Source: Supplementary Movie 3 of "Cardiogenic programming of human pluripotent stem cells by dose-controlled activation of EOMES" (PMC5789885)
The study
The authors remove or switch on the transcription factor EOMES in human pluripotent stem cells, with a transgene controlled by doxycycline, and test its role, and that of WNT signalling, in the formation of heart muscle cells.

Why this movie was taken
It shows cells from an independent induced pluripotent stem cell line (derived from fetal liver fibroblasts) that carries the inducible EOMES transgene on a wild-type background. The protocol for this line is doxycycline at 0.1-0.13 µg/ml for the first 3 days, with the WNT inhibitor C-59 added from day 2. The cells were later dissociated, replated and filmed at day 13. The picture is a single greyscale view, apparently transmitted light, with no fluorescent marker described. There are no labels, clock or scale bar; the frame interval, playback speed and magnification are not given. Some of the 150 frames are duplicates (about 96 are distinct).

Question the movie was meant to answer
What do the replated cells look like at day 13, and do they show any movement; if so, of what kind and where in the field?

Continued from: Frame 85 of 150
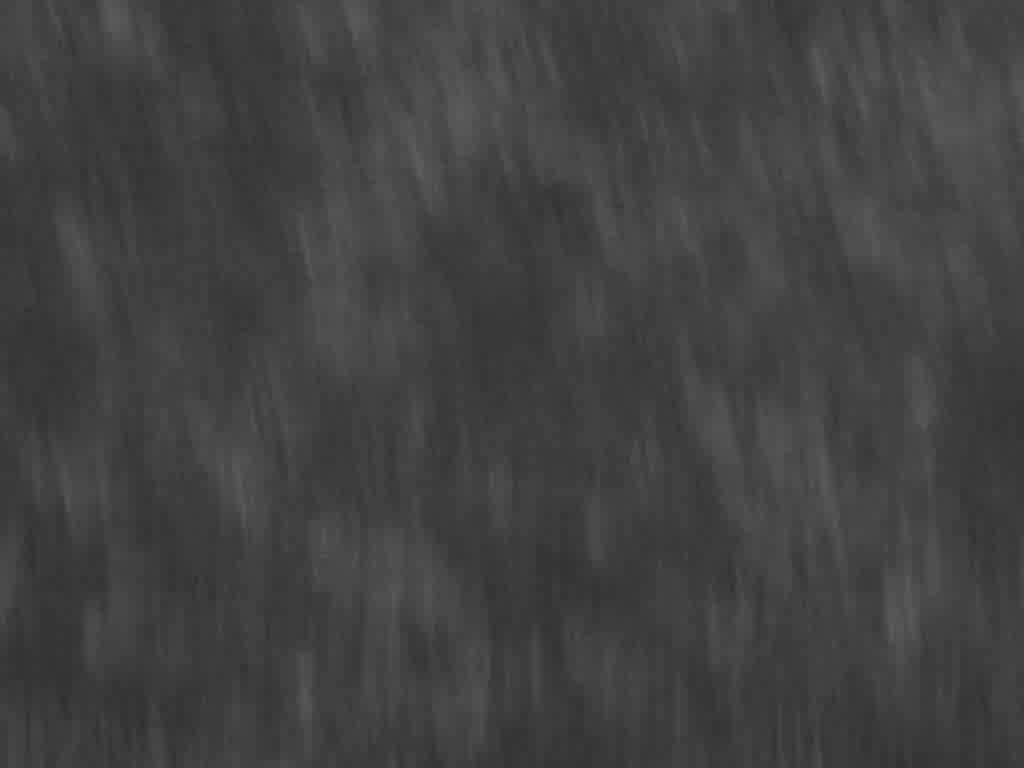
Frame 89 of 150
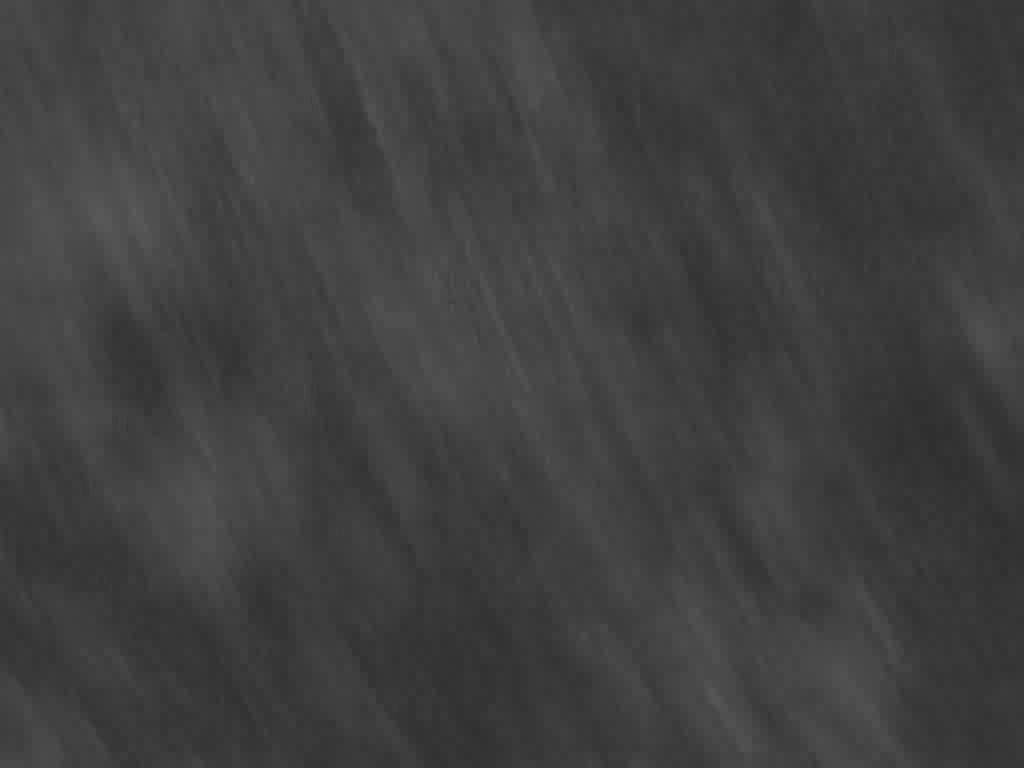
The cells show no readable behaviour of their own here, because the dish is again being carried past the lens. The streaks run through the whole layer and change direction between frames, as they would if someone were steering the dish by hand; a contraction would pull on cells locally and leave anchored neighbours in place. When the movement eases for one frame, granular tissue with scattered brighter clumps and darker, smoother patches comes into view before blurring again. I cannot match it to either earlier region, but it suggests that the replated cells cover this stretch too, with the same uneven thickness or density.

Any twitch in the tissue now passing would be hidden. At the spacing of the three beats seen so far, however, the next is not due during this passage, so a shared rhythm would probably lose no beat here. Whether this stretch of tissue beats cannot be judged until it is held still.

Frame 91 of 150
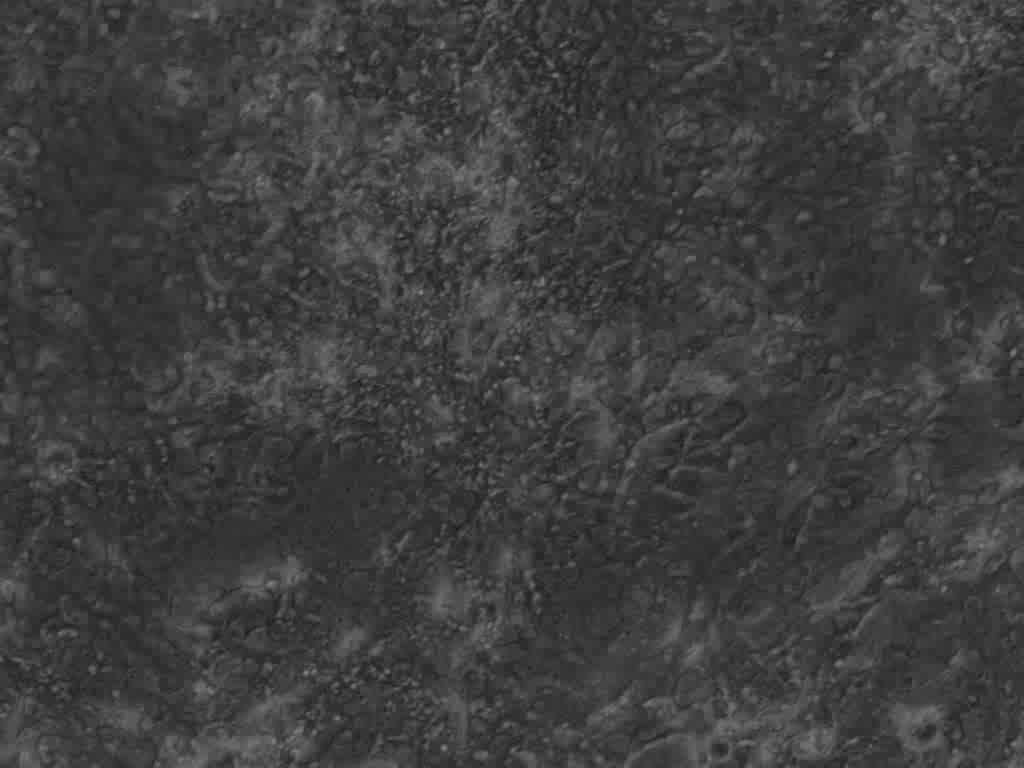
The replated cells come back into view as the dish slows, in what is probably a third region, since I cannot match its features to either earlier one. Here too they have rebuilt a nearly continuous layer. A dense, granular band runs through the middle, probably where cells are packed or piled up, with smoother patches of thinner cells or sparse cover on either side. Next to the band, slender cells or cell edges lie roughly parallel. They could be cardiomyocytes aligned under shared tension or fibroblast-like cells, and shape alone cannot separate these.

No contraction can be read yet: only the last frame is sharp, and the change before it is the dish slowing. If cardiomyocytes are coupled within the dense band, a twitch should draw the slender cells toward it and release them, while the ring-shaped bodies with dark centres farther away lag or stay still. Beating here remains untested.

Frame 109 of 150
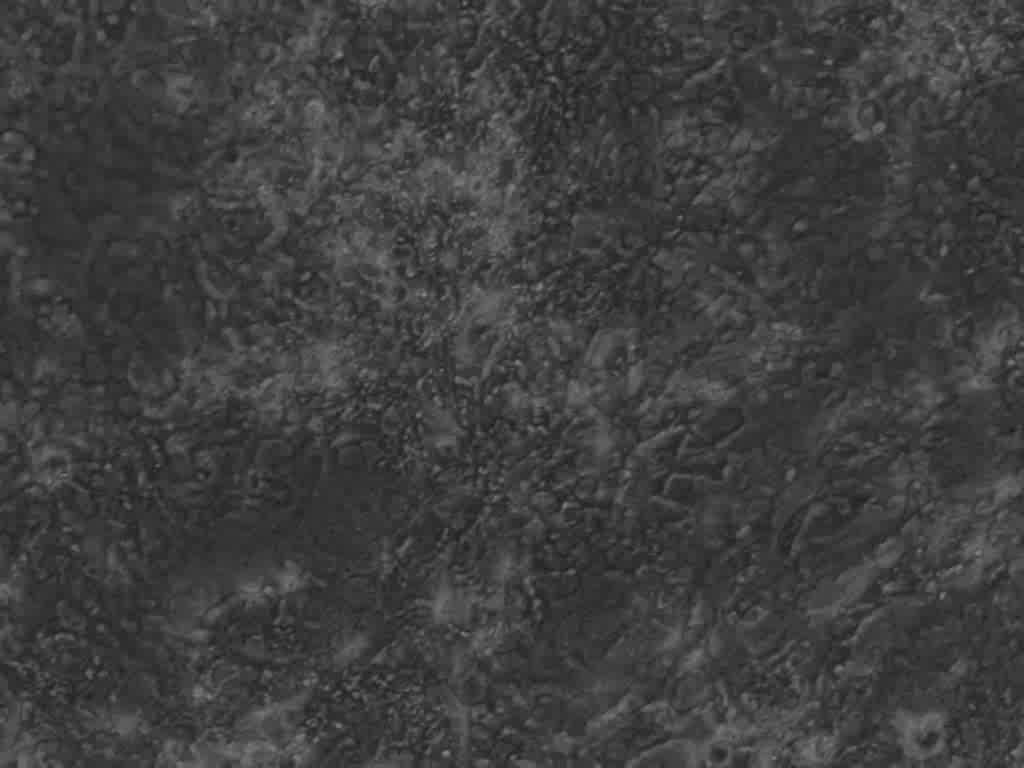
The tissue in the third region contracts, so this area beats as well. Once the dish has settled, the cells are still until frame 100, start to move at frames 101-102, are nearly fully shortened by frame 104 and hold until frame 108. The slender cells are pulled sideways toward the dense band. Tissue in the band first shifts along it one way and then reverses, and its granules converge there. The smooth area beside the band is stretched. Dark-centred ring-shaped bodies near the margins are towed too, in different directions, whereas the bright clump beyond the smooth area moves little. In the last frame the shortening just begins to ease.

Displacements that differ in direction and converge on the band point to cardiomyocytes shortening in or under it, with slender neighbours pulled through their attachments. The slender cells could themselves be contractile or fibroblast-like; being towed does not decide it. The early pull and reversal recall the first region and suggest that parts of the tissue reach full force slightly out of step. This beat starts about 30 frames after the one in the second region, so the spacing stays at 30-35 frames although the tissue in view has changed. That fits one rhythm across the culture, but independently paced areas with similar rates cannot be excluded.

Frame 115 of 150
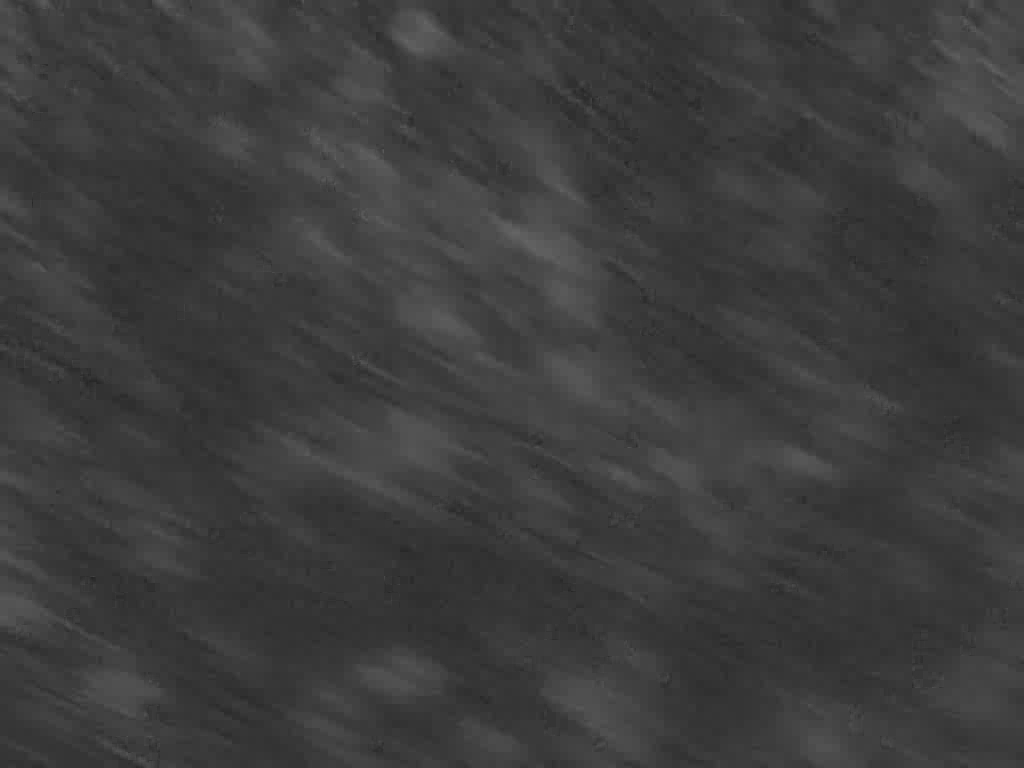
The tissue in the third region relaxes, completing its beat shortly before the view is lost. The slender cells move back from the dense band over about four frames, and the band's granules return along the path they came. By frame 113 most of the displacement has gone. One dark-centred ring-shaped body near the margin, drawn one way while the tissue shortened, swings past its resting place to the other side before coming back.

The recoil settles what the pull left open: cells that shorten, hold and then release their neighbours within about a dozen frames are probably twitching cardiomyocytes. The overshoot suggests that adjacent cells let go at different times, so those still shortened pull the freed tissue toward them. That could reflect uneven calcium clearance or a delay in excitation, and this movie cannot separate the two. The third region therefore behaves like the other two, with a short contraction and a similar spacing from the beat before it.

The final diagonal streaking crosses the whole layer and is the dish moving again, which hides anything later here.

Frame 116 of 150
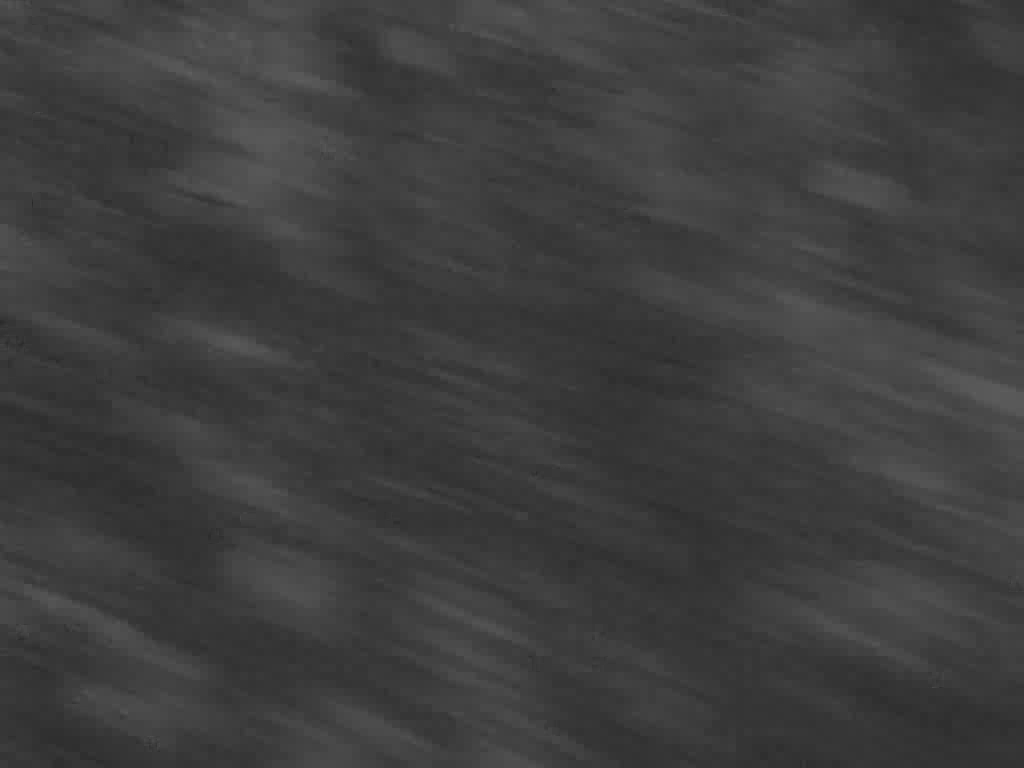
The cells show no readable behaviour of their own here, because the dish is still being carried past the lens. The whole layer remains smeared, and the streaks now lie at a shallower angle than one frame earlier, so the direction of travel is changing while the tissue itself gives no sign of a local pull. No cell or clump can be matched between the two frames, and the third region has probably been left behind.

The blurred lighter and darker patches suggest that replated cells of uneven thickness or density cover this stretch too, but they cannot separate cardiomyocytes from other cells. A twitch here would be hidden under the much larger displacement of the dish. The evidence is therefore unchanged: two beats in the first region and one in each of the next two, at similar spacing, with synchrony between regions inferred only from timing because no two were seen together.

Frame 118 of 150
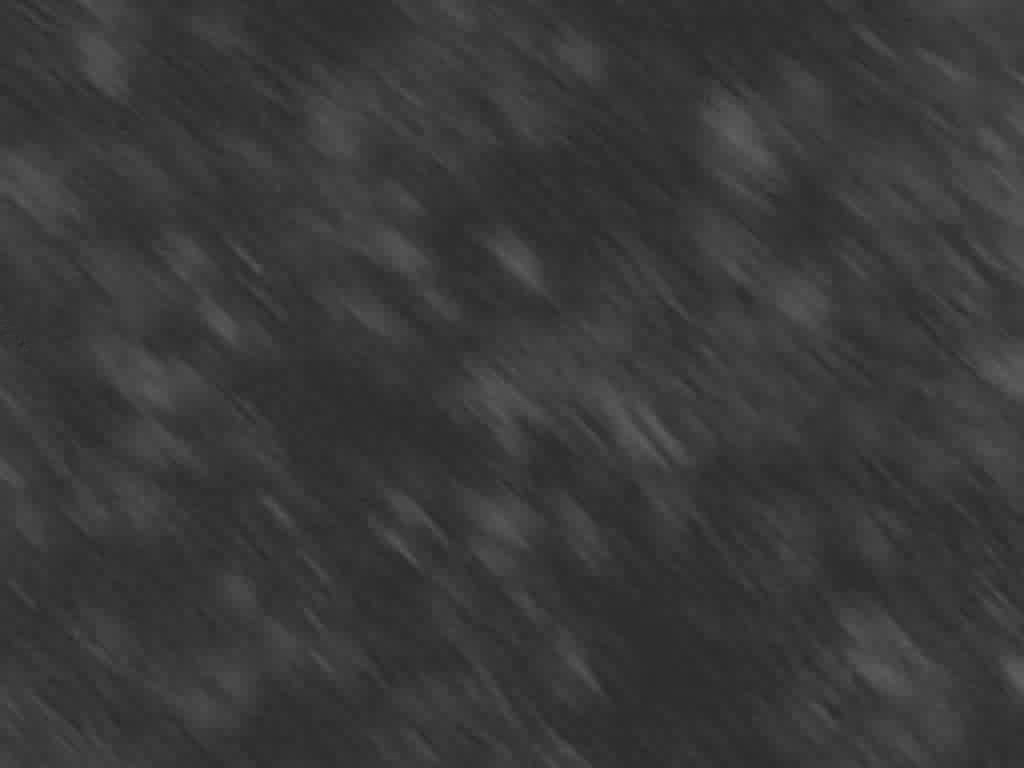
The cells still show no readable behaviour of their own, because the dish has not yet stopped moving. The streaks steepen from frame to frame and are shorter by the last one, so the travel is changing direction and slowing, and the tissue begins to resolve into many separate brighter clumps among darker, smoother patches. Thick or rounded groups of cells, and perhaps loosely attached dying cells, would look like this, with thinner cells or sparse cover between them. None of these clumps can be matched to the earlier regions, so this is probably a fourth stretch of the replated layer, again uneven in thickness or density.

The clumps are all smeared in the same direction, as a moving dish would leave them, whereas shortening cardiomyocytes would draw neighbours together. Beating here can be judged only once the dish settles; the evidence for contraction is unchanged.

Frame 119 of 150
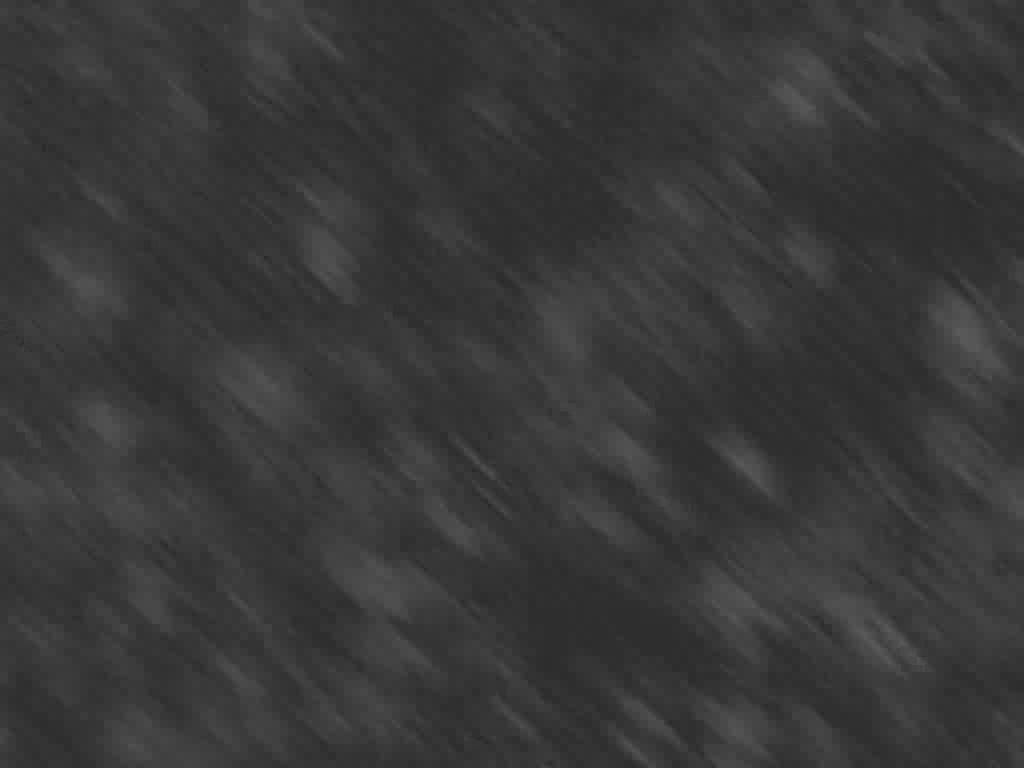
The replated cells are carried along as one firmly anchored layer, and nothing in this interval shows them contracting. For the first time during this passage, individual clumps can be matched across the move. The compact bright clump, the larger one beyond it and the striped patch nearby all travel by nearly the same distance in the same direction, and the darker, smoother areas between them keep their shape. A twitching group of cardiomyocytes would instead change the spacing between clumps, so the dish is moving, although blur this strong could hide a small local pull.

The kept spacing suggests that these clumps are held by the dish or by neighbouring cells, probably as thick or piled-up groups. Freely floating dead cells would tend to lag in the medium, so they now fit less well. Whether this stretch contains beating cells remains open until the dish stops.

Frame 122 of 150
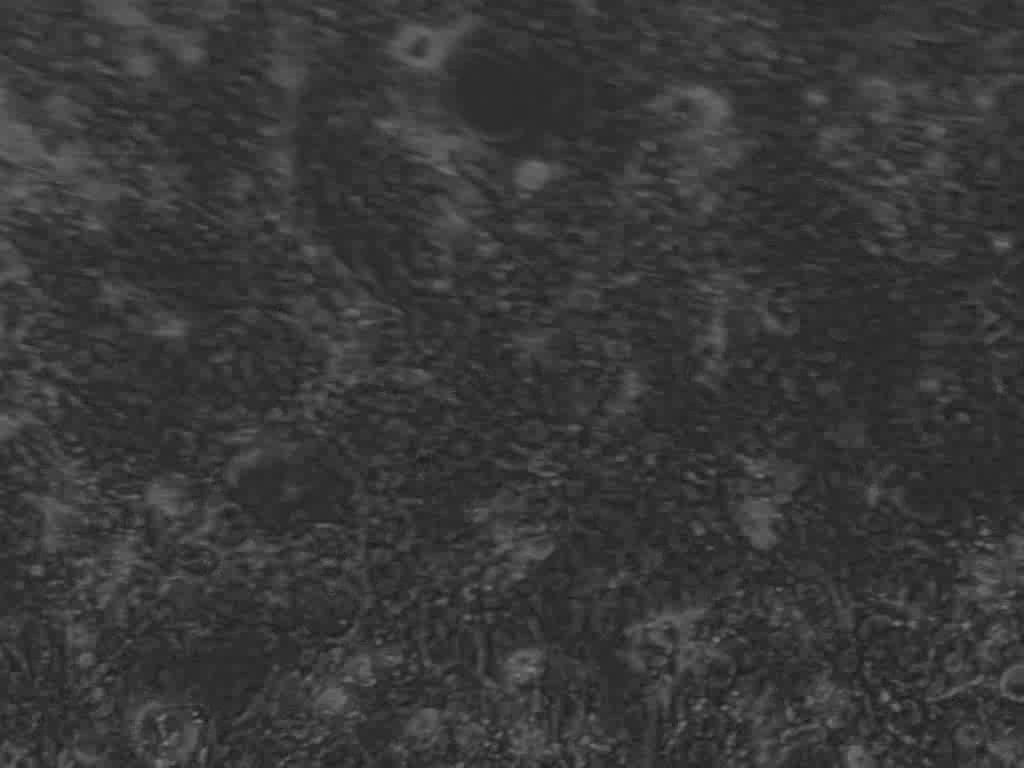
The replated cells come back into view as an attached, dense layer, still carried along by the dish, with no contraction that can be separated from that movement. From frame to frame, the paired ring-shaped bodies, the star-shaped bright patch and, once it appears, the rounded body beside the dark smooth patch travel by nearly the same distance in the same direction. A twitch would change their spacing, although the remaining blur could hide a weak one.

The tissue is again mixed: granular areas, probably packed or overlapping cells, surround smooth patches of thinner cells or sparse cover. The ring-shaped bodies, like those seen before, could be vesicles or swollen, dying cells. The larger one of the pair, with a smaller body at its side, recalls the landmark in the second region, so this may not be new tissue, but I cannot confirm a match. If the dish stops here, these bodies could reveal local pulling by cardiomyocytes; beating here remains untested.

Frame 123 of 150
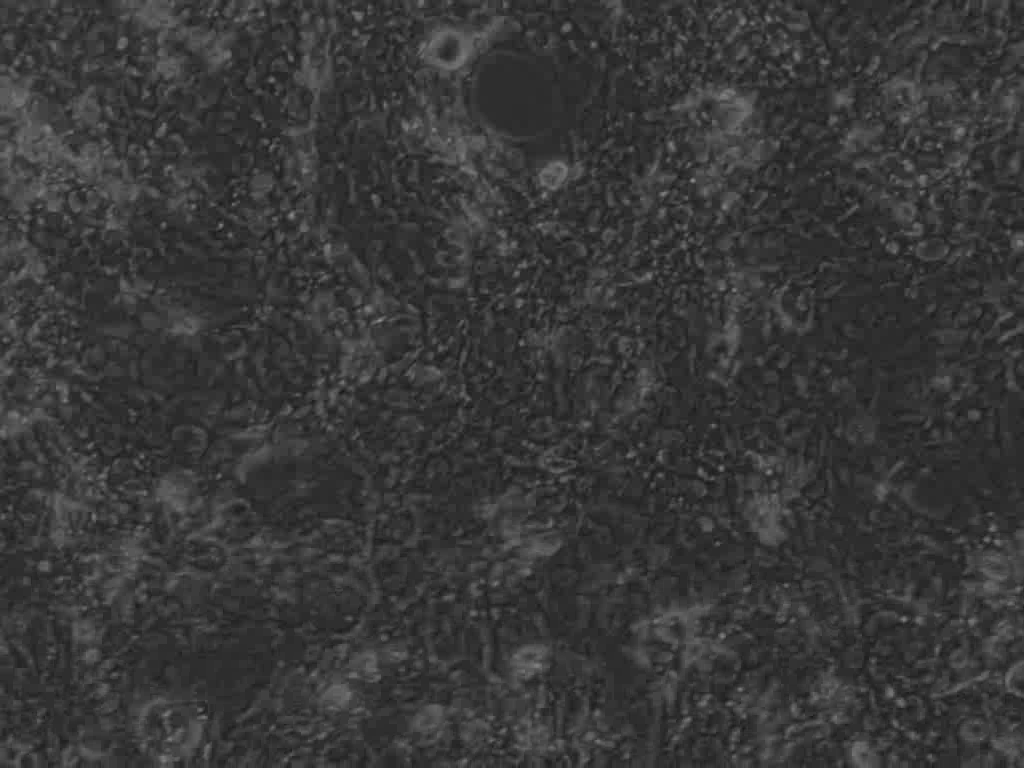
The replated cells come into sharp view as the dish slows or stops, and nothing here shows contraction. The ring-shaped body beside the smooth patch moves clearly sideways and the small bright body below it moves less. The clumps at the opposite margin barely move, so spacing changes as it would in a twitch. However, the shift shrinks steadily across the whole layer and matches along each level, in granular and smooth tissue alike. That fits a camera reading the image line by line while the dish halts. Shortening cardiomyocytes would pull toward a local focus.

The smooth patch now has a crisp, rounded border, so it could be a fluid-filled blister or one very thin, spread cell; bare dish is also possible. Granular tissue, probably crowded or overlapping cells, abuts it. The ring-shaped body and its smaller companion recall the second region, but I cannot confirm a match. With the cells resolved, later frames can test for a local pull and recoil.

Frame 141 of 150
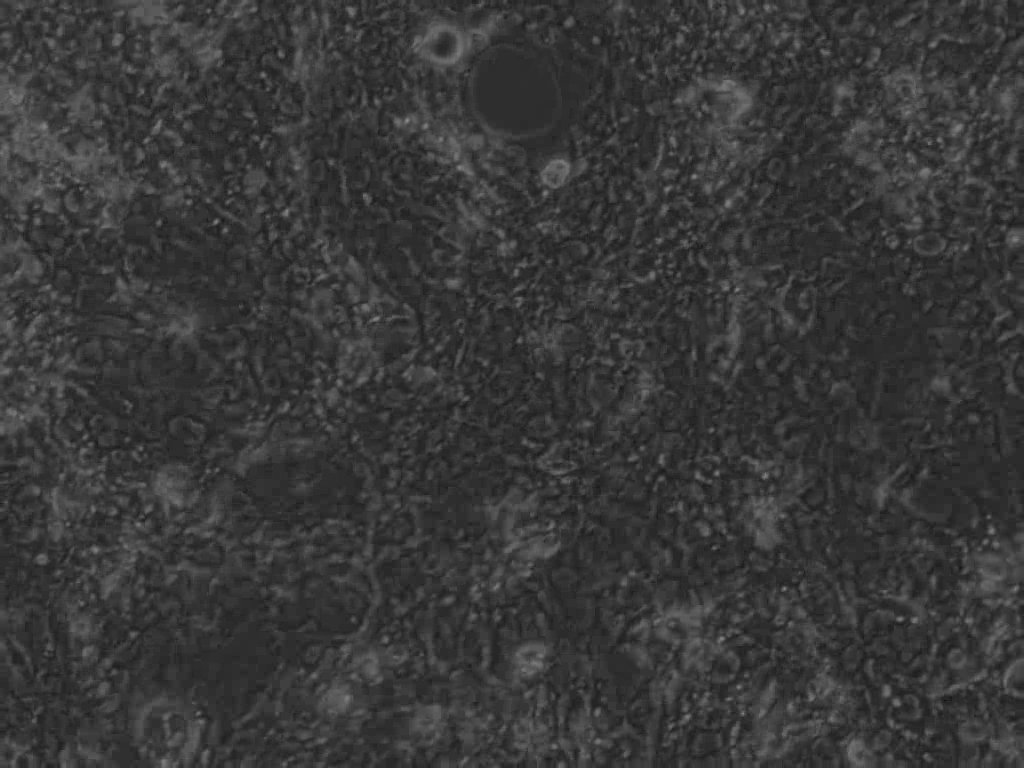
The tissue in this last-viewed region contracts, with the largest typical displacement of the four regions. The cells are still from the settling of the dish until frame 132, start to move at frame 133, reach full shortening by about frame 137, and hold until frame 140. The ring-shaped body beside the smooth patch and the small bright body on its other side are pulled in different directions, moving apart by about 3%, and the patch itself lengthens by about 4%. The strip of tissue through the patch is stretched because cells on either side shorten and draw it outward. By frame 141 the tissue is beginning to relax.

The smooth patch is therefore passive and compliant: it gives way to its neighbours' pull and does not contract itself, as expected of a thin cell, a fluid-filled blister or an opening rimmed by cells. Most of the granular tissue takes part, while a paired cluster at the far margin hardly moves, so dish drift cannot explain the pattern. As in the first and third regions, the cells are first drawn one way and then pulled back, which suggests neighbours reaching full force slightly out of step. The beat starts about 31 frames after the one in the third region, so the rhythm continues across another change of view.

